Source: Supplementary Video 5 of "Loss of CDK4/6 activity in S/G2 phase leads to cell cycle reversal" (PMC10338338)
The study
The authors film and automatically track single human cells carrying activity reporters, and test what mitogen signalling and the kinases CDK4/6 do after a cell has entered S phase.

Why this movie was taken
It is a single-cell example in U2OS (human osteosarcoma) cells. One cell, marked by a white arrow and kept centred, is imaged untreated, then given a CDK4/6 inhibitor while in S/G2 (time 0, dashed line). Top, left to right: CDK2 sensor (green; moves from nucleus to cytoplasm as CDK2 activity rises), APC/C degron reporter (red; destroyed when APC/C is active, so it builds up when APC/C is off) and nucleus (blue; H2B-mTurquoise). Each image box is 40 × 40 µm. Below, the arrowed cell's traces are plotted against time in hours: CDK2 activity (green, left axis) and APC/C activity (red, right axis; high when the red reporter is low). The axis runs from about −22 to +44 h; 334 frames, so roughly 12 min apart (inferred).

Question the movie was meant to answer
What happens to CDK2 activity, APC/C activity and the fate of a cell given a CDK4/6 inhibitor in S/G2?

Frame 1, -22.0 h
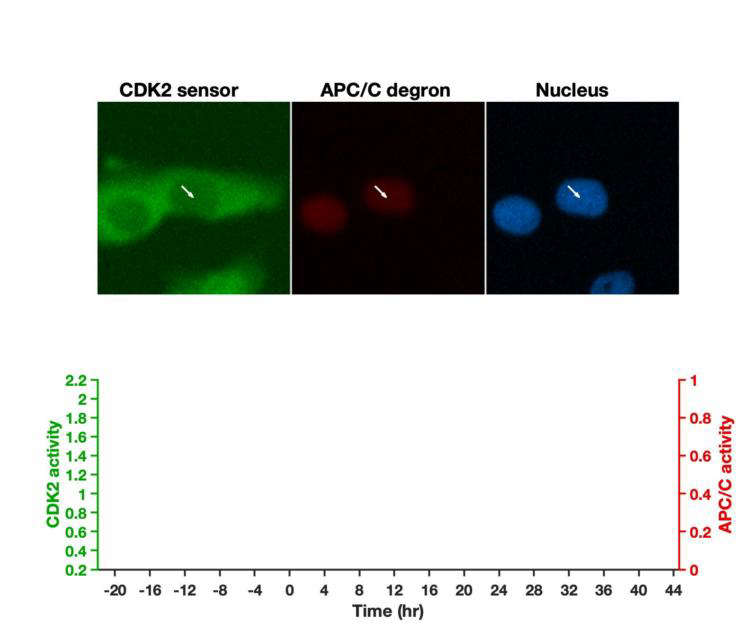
These U2OS cells carry a readout of the switch from G1 into S phase. In the standard model, mitogens drive cyclin D-CDK4/6 to start phosphorylating Rb. This frees E2F to make cyclins E and A, which activate CDK2, and CDK2 in turn keeps Rb phosphorylated. Around S-phase entry, CDK2 and the E2F target EMI1 shut off APC/C-Cdh1, so the degron reporter escapes destruction and accumulates. That loop is usually thought to make the cell independent of CDK4/6 until it divides. The experiment tests this by inhibiting CDK4/6 after APC/C is already off and asking whether CDK2 activity holds up through to mitosis.

Now, 22 h before drug, the arrowed cell is untreated and already past the G1/S switch, probably in S or G2. Its CDK2 sensor is dimmer in the nucleus than in the cytoplasm, so CDK2 is active, and its nucleus holds degron reporter, so APC/C is off. The compact, smooth H2B signal shows an interphase nucleus. Its left neighbour is in a similar state. The lower cell has no visible degron and its sensor is not clearly excluded from the nucleus, which suggests G0/G1. With this much time left, the arrowed cell could divide before treatment, in which case the drug would meet a daughter's cycle.

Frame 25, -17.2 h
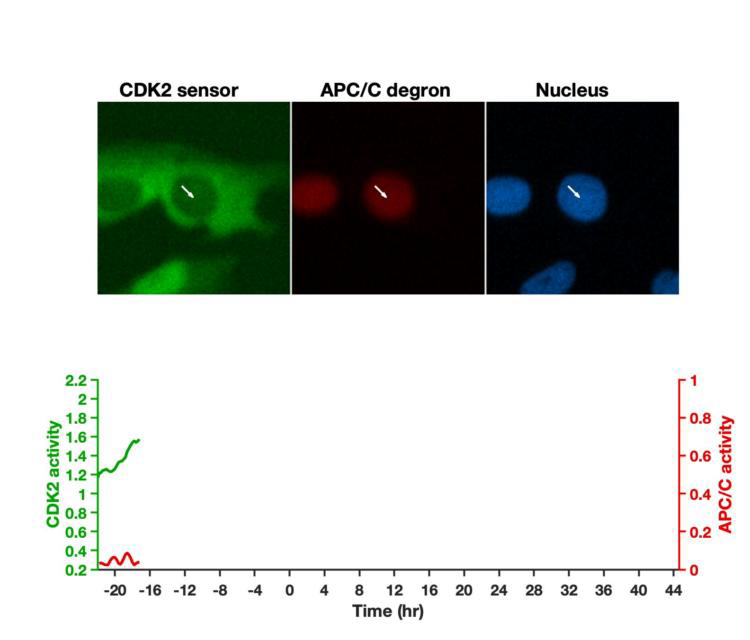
The arrowed cell is moving further through S/G2, with its CDK2 activity climbing while APC/C stays off. CDK2 activity holds near 1.2-1.25 for the first hour or two, then rises to about 1.55 by -17.2 h, with a hint of levelling at the end. Over the same period the nucleus becomes a clearly darker disc ringed by cytoplasmic sensor. The likely driver is cyclin A, which E2F keeps producing and inactive APC/C cannot destroy. In other work, CDK1 can also phosphorylate this type of sensor late in the cycle.

The degron reporter brightens steadily, so synthesis is outpacing destruction. The small wiggles in APC/C activity, all below 0.1, are probably measurement noise. The nucleus looks rounder and somewhat larger, which fits DNA replication and G2 growth, but the chromatin is uncondensed, so mitosis has not begun.

The lower neighbour now shows sensor concentrated in its nucleus and still no degron, strengthening the G0/G1 reading.

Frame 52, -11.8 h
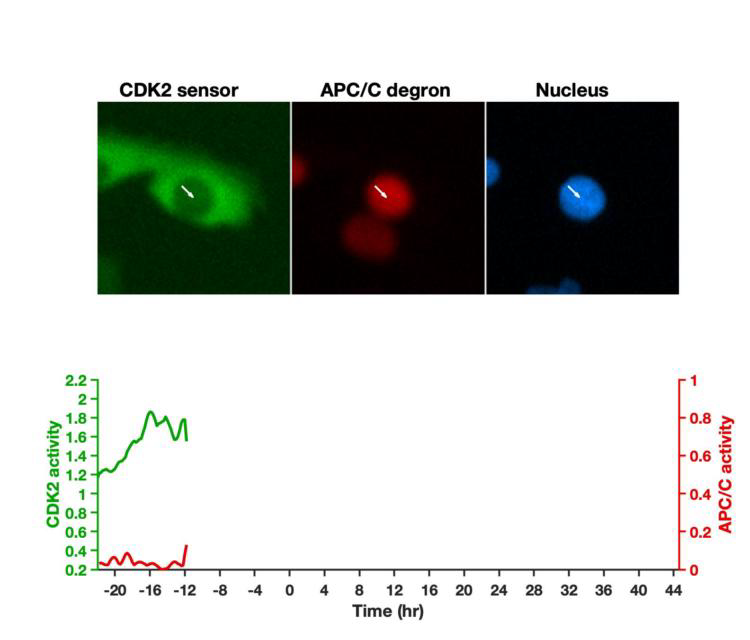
The arrowed cell is reaching the end of G2 and probably starting to enter mitosis, still about 12 h before drug. Its CDK2 activity resumes climbing to about 1.85 near -16 h, then swings between roughly 1.55 and 1.8. The swings may be largely measurement noise, so I would read a high plateau rather than loss of activity. Degron continues to accumulate.

By -11.8 h the cell has drawn in its long extension and become more compact, and its nucleus is slightly smaller, with brighter H2B and degron. This fits early chromatin compaction and mitotic rounding, probably driven by cyclin B-CDK1. The sensor is still excluded from the nucleus, so the envelope appears intact.

APC/C activity ticks up to about 0.13, yet degron is at its brightest so far; the uptick may reflect trace smoothing ahead of mitotic degradation.

The degron-positive nucleus now alongside moved in from outside the field and shows no H2B signal, so it is not a daughter.

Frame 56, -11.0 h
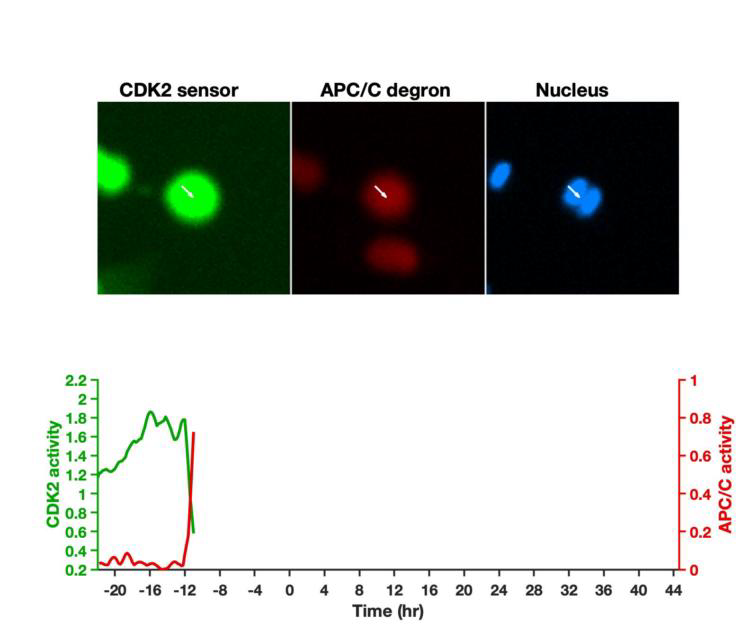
The arrowed cell goes through mitosis, moving from intact nucleus to probable early anaphase in about 40 minutes, still 11 h before drug. At -11.6 h the sensor is still excluded from the nucleus. By -11.4 h sensor and degron fill the whole cell and H2B forms a condensed ring, so the envelope has broken down, a step driven by cyclin B-CDK1. The cell then rounds up and its chromosomes gather into a compact plate, which by -11.0 h has become two adjoining masses, most likely separating sister chromatids.

The plunge in CDK2 activity to 0.6 mainly reflects loss of the nuclear boundary, with smoothing starting it early; it does not show the kinase switching off. Likewise, APC/C activity's rise to 0.72 begins with degron spilling out and diluting. Degron dims only modestly by -11.0 h, perhaps the first true destruction.

The left neighbour rounds up almost in step and has a bar-like metaphase plate, so the two may be sisters. The drug will therefore probably meet one of the arrowed cell's daughters.

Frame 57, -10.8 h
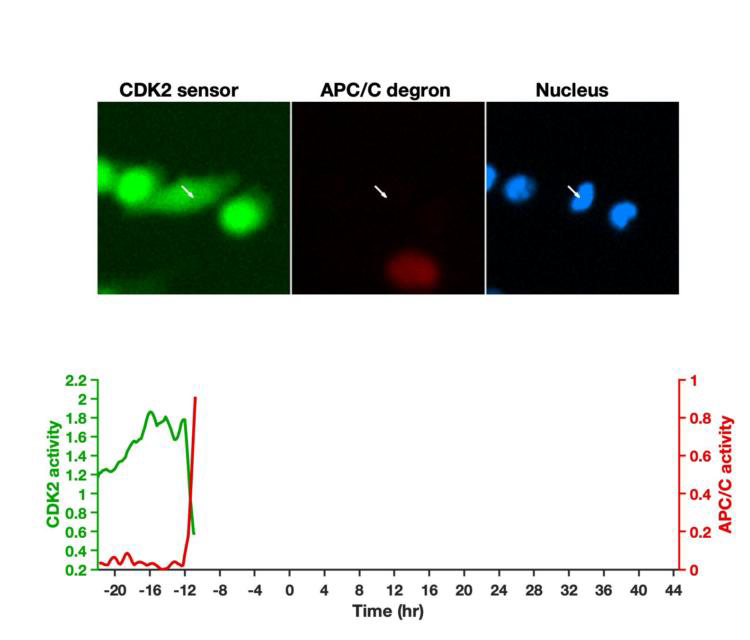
The arrowed cell has finished separating its chromosomes and appears to have split in two, while APC/C destroys the degron. The two adjoining H2B masses are now well apart. The arrowed daughter is already stretching out and flattening, so its sensor looks dimmer, while its probable sister beside it is still round. The left neighbour's metaphase plate has also given way to two masses, keeping the sister-cell idea plausible.

Degron, only modestly dimmed at -11.0 h, is now almost undetectable in both dividing pairs, yet persists in the nearby cell without H2B signal. The loss is therefore true destruction in the dividing cells. APC/C-Cdc20 probably began it at anaphase, with Cdh1 taking over at mitotic exit; APC/C activity reaches about 0.9.

CDK2 activity ends near 0.57. The arrowed daughter shows no nuclear exclusion of sensor, consistent with low CDK2 activity, but its nuclear envelope may still be re-forming. This daughter must enter S phase again before drug arrives.

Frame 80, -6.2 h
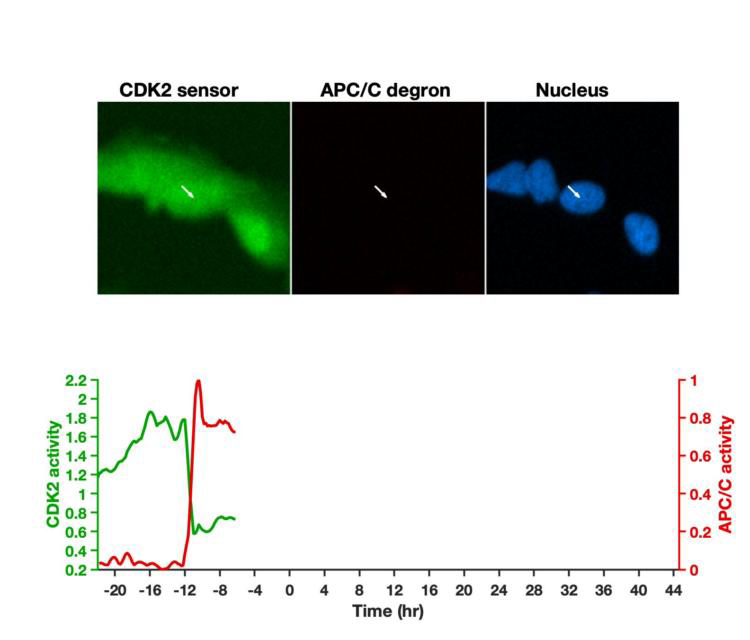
The arrowed daughter has settled into G1, with APC/C active and CDK2 activity low to intermediate. By -10.0 h its compact chromosome mass has become a broader, dimmer oval nucleus, showing chromatin decondensation. Sensor collects in that nucleus, and in its probable sister's, which shows that the nuclear boundary is back and CDK2 is low. CDK2 activity stays near 0.6-0.65 until about -9 h, rises to 0.75 by -8 h, then levels off. In other work, cells leaving mitosis with intermediate CDK2 activity tend to recommit quickly, while those with low activity and high p21 pause; this small rise hints at the first course but does not settle it.

APC/C activity peaks at 1, then settles near 0.75, yet degron remains undetectable. Cdh1 is probably still destroying it, so the drop may reflect the re-forming nucleus or reporter background. The slight late dip to 0.72 is not yet inactivation. The probable sister and the left pair also lack degron, consistent with G1.

The neighbour without H2B signal passes through its own untreated mitosis: its degron spreads through the cell at -9.8 h as the envelope breaks down, gathers into a rounded cell by -9.6 h and is gone by -9.2 h. About 6 h remain for the arrowed daughter to enter S phase before drug.

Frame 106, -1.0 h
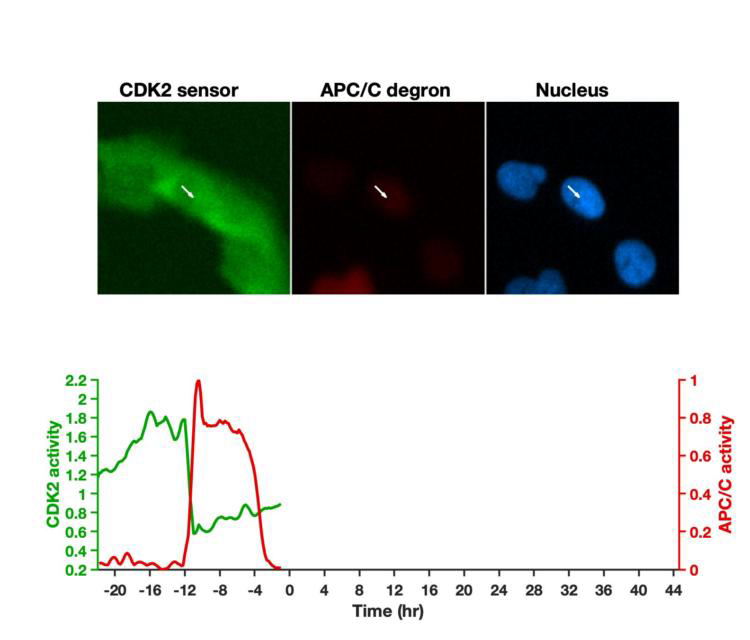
The arrowed daughter has crossed from G1 into what is probably early S phase, with APC/C switching off about 7 h after mitosis and just before drug. APC/C activity slopes down from about -6 h, drops steeply between -4.4 and -2.8 h, and is near zero by -1.0 h. Faint degron is discernible in the nucleus only from about -2.8 h and then brightens, because reporter must be made anew once destruction stops. The steep fall fits the mutual inhibition between EMI1 and APC/C-Cdh1 known from other work.

CDK2 activity, by contrast, creeps up unevenly to only about 0.88, far below the mother's 1.8, and the sensor is not yet clearly excluded from the nucleus. Cyclin A has probably only begun to accumulate.

The probable sister and the left neighbour gain degron almost in step, suggesting shared inherited signals. This quick recommitment supports the earlier hint from intermediate CDK2 activity. The drug will therefore arrive after APC/C inactivation, but while CDK2 activity is still modest.

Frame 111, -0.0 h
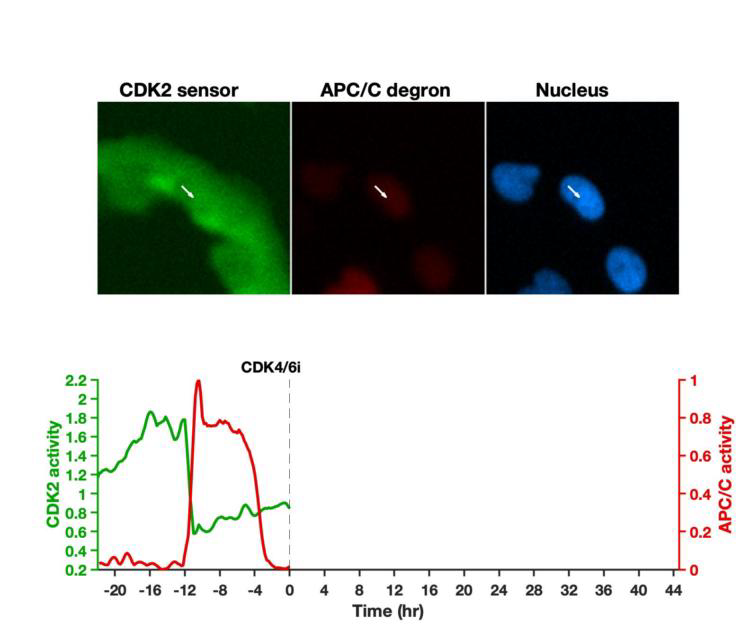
The arrowed daughter meets the CDK4/6 inhibitor in what is probably early S phase, with APC/C off but CDK2 activity still modest. Over the last hour its nuclear degron brightens slightly and APC/C activity stays near zero, so Cdh1 remains inactive and new reporter keeps accumulating. The probable sister and left neighbour also hold faint degron. The probable sister seems ahead in CDK2 activity: sensor is already dimmer in her nucleus than around it, about 1.2-fold, while in the arrowed daughter the two are about equal.

CDK2 activity reaches only about 0.9, then slips to about 0.86 as the drug arrives. That slip is no larger than earlier wiggles and too early to call a drug response, although smoothing could draw in later values.

From here the two models predict different outcomes. If CDK2 now sustains Rb phosphorylation and cyclin A synthesis by itself, its activity should climb towards the mother's 1.8 and the cell should divide. If CDK4/6 is still needed to support E2F and cyclin A, CDK2 activity should fall, possibly letting APC/C switch back on before mitosis.

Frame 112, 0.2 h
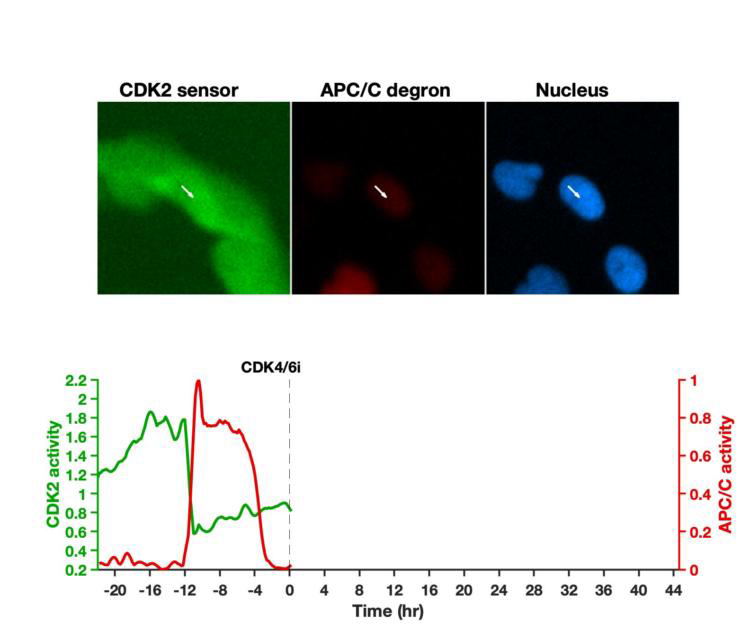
The arrowed daughter has had the inhibitor for only about 12 minutes and shows no convincing response yet. Its CDK2 trace continues the slip that began as the drug arrived, from about 0.86 to 0.82, and sensor looks brighter over the nucleus. The lower-right probable sister's sensor brightens too, and so does the cell-free background in the same frame, so adding medium has changed the imaging and probably disturbed the reading.

The dip is best read as a handling effect. In the study's companion MCF-10A movie, a cell given only the DMSO vehicle shows the same kind of dip at the moment of addition, from about 1.5 to 1.2, and then recovers. The change is also too quick for the Rb-E2F route, which needs time to deplete cyclin A mRNA and protein.

Nuclear degron persists essentially unchanged, and the vehicle-treated cell shows a similar tiny uptick in APC/C activity, so the value of about 0.02 here is not reactivation. The next few hours must show whether CDK2 recovers.

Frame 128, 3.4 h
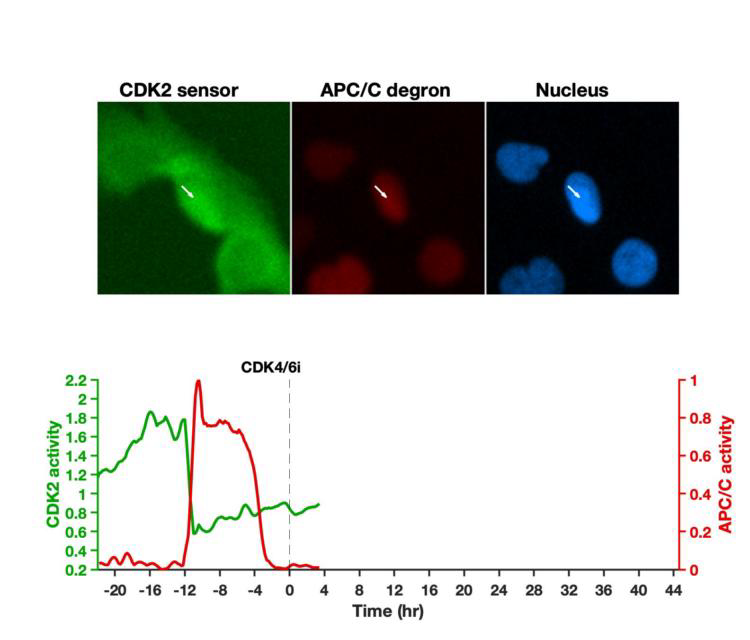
The arrowed daughter holds its S-phase state through the first 3 h of CDK4/6 inhibition, with APC/C off and CDK2 activity not lost. Its CDK2 activity bottoms near 0.78 about an hour after drug, then recovers to about 0.88, roughly its pre-drug level. The probable sister's sensor exclusion weakens and begins to return over the same hours. The shared, transient dip fits a disturbance from adding medium better than drug action. Existing cyclin E/A-CDK2 evidently needs no CDK4/6 activity to persist for a few hours.

The cell has made almost no net gain in CDK2 activity, however, and sensor is still not clearly excluded from its nucleus. Blunted E2F-driven cyclin A synthesis could explain this, but its rise was already slow before drug.

Nuclear degron brightens by more than half while APC/C activity stays below about 0.03, so EMI1 and CDK2 are probably still restraining Cdh1. The nucleus enlarges slightly over the same time, so the brightening is real accumulation and not concentration into a smaller nucleus. Degron also rises in the probable sister. Neither model is excluded yet.

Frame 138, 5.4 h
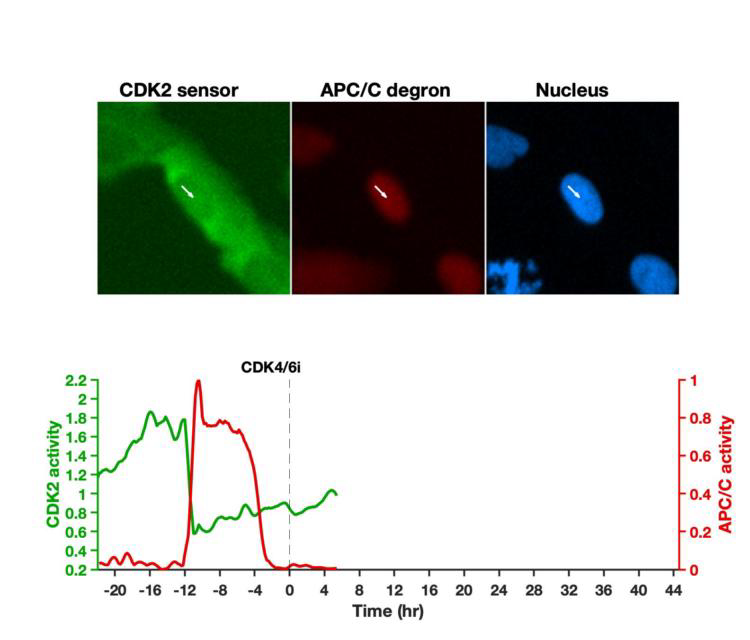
The arrowed cell is raising its CDK2 activity without CDK4/6 activity, passing its pre-drug level while APC/C stays off. CDK2 activity climbs from about 0.88 to 1.03 by 5.0 h, then slips to about 0.98, a dip no bigger than earlier wiggles. Sensor, previously brighter over the nucleus, is now more even, with bright patches beside it, which fits net export. Degron strengthens slightly, so Cdh1 remains restrained. Cyclin A is probably still accumulating, either because CDK2 keeps Rb phosphorylated or because mRNA made earlier is still being translated. The rise favours a self-sustaining loop for now, but activity remains far below the mother's 1.8.

The bright-degron neighbour to the lower left enters mitosis between 5.0 and 5.4 h: its H2B condenses into clumps and its degron spreads through the cell, showing envelope breakdown. It was probably in late S or G2 at drug addition, close enough to mitosis to get there without CDK4/6. The arrowed cell, treated earlier in its cycle, must sustain CDK2 much longer.

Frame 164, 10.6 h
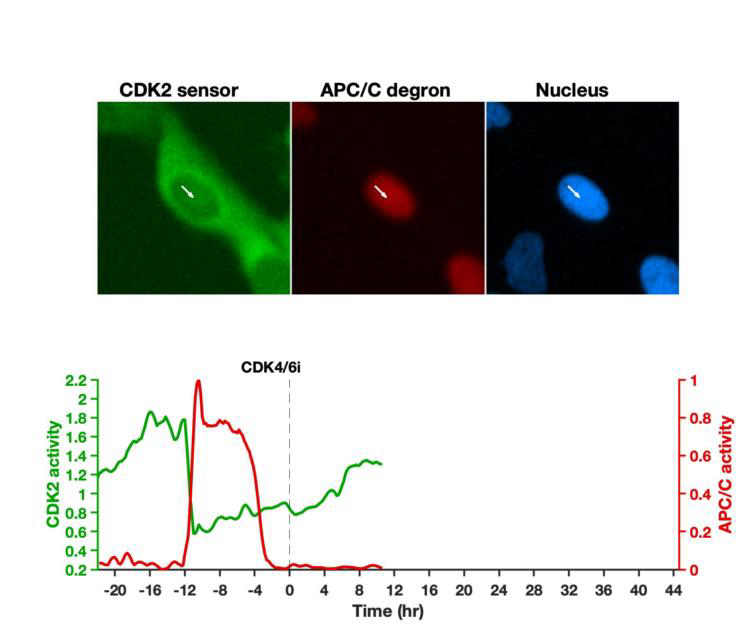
The arrowed cell is advancing through S, perhaps into G2, and building substantial CDK2 activity without CDK4/6 activity, but the rise then stalls. CDK2 activity climbs quickly from about 0.98 to 1.28 by 7.2 h, peaks near 1.35 at about 9 h, and ends near 1.31. The nucleus becomes a distinct dark oval within bright cytoplasm, the first clear sensor exclusion in this daughter. Cyclin A-CDK2 has probably accumulated while APC/C stays below about 0.03, and degron keeps brightening. The probable sister, lower right, excludes sensor more strongly still, about 1.9-fold against 1.5-fold, with similar degron, so she has kept her lead in CDK2 activity under the same drug.

This strengthens the self-sustaining view in the short term. Yet the arrowed cell's plateau lies well below the mother's 1.8, and could mean either a pause like hers or weakening E2F output now limiting cyclin A; the final dip is too small to tell.

The mitotic neighbour finished dividing by 6.2 h, leaving two degron-negative interphase nuclei. Its APC/C therefore reactivated through normal mitotic exit despite drug. The arrowed nucleus remains uncondensed.

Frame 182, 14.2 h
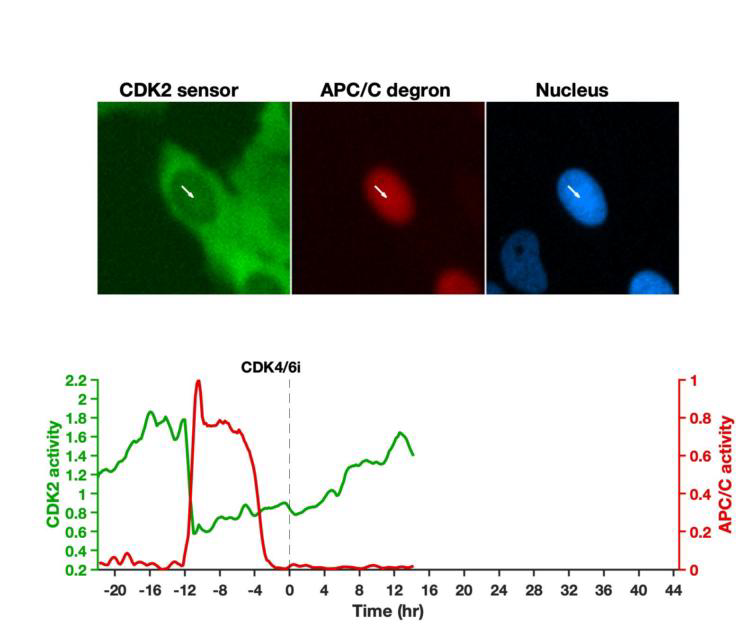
The arrowed cell pushes its CDK2 activity up once more without CDK4/6 activity, then loses part of that gain while still in S/G2. CDK2 activity leaves its plateau near 1.31 at about 11 h and peaks at about 1.64 near 12.7 h, so the plateau was a pause and not a ceiling. It then slides to about 1.41 by 14.2 h. The nucleus stays a dark oval with smooth H2B, so the envelope is intact and mitotic breakdown, which made the mother's activity plunge, cannot explain this fall.

The drop of about 0.23 resembles the mother's swings late in G2, so it may recover; sensor from a neighbour spreading alongside could also distort the cytoplasmic reading. Alternatively, weakening E2F output may finally be limiting cyclin A, a slow effect that would fit this delay.

Meanwhile the nucleus enlarges by about a fifth and passes the largest size its mother's reached before dividing, so growth continues while mitosis does not come. Degron remains bright and APC/C activity stays near 0.01-0.02, so any decline in CDK2 activity has begun without detectable APC/C reactivation.

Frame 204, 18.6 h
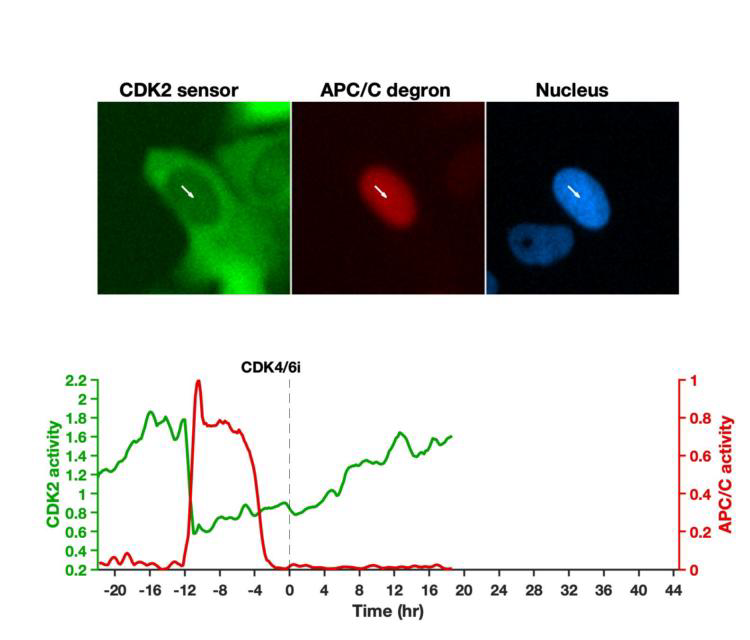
The arrowed cell regains its CDK2 activity without CDK4/6 activity but remains in S/G2, still without starting mitosis. Its CDK2 activity bottoms near 1.38 just before 15 h, rises to about 1.58 by 16.5 h and, after a small dip, ends near 1.6, almost back at its earlier peak. The fall at 14.2 h was therefore a swing like the mother's, not the start of a lasting loss. Degron stays bright and APC/C activity remains at or below about 0.03, so cyclin A probably remains protected from Cdh1 and persists with the sensor still excluded from the nucleus.

The nucleus grows by almost another fifth, to about 1.8 times its area at drug addition and 1.4 times its mother's largest, with smooth H2B and no rounding. Its total H2B signal nearly doubles too, so flattening alone is an unlikely explanation; the cell is probably overgrowing. In other work, cells held in G1 by CDK4/6 inhibitors also keep growing (PMC10912267).

About 21 h have now passed since APC/C switched off, a long S/G2 for U2OS. Weaker E2F output may be slowing cyclin A and B build-up, but replication stress or ordinary cell-to-cell variation could also delay mitosis. High CDK2 activity alone does not yet establish that this cell will divide.

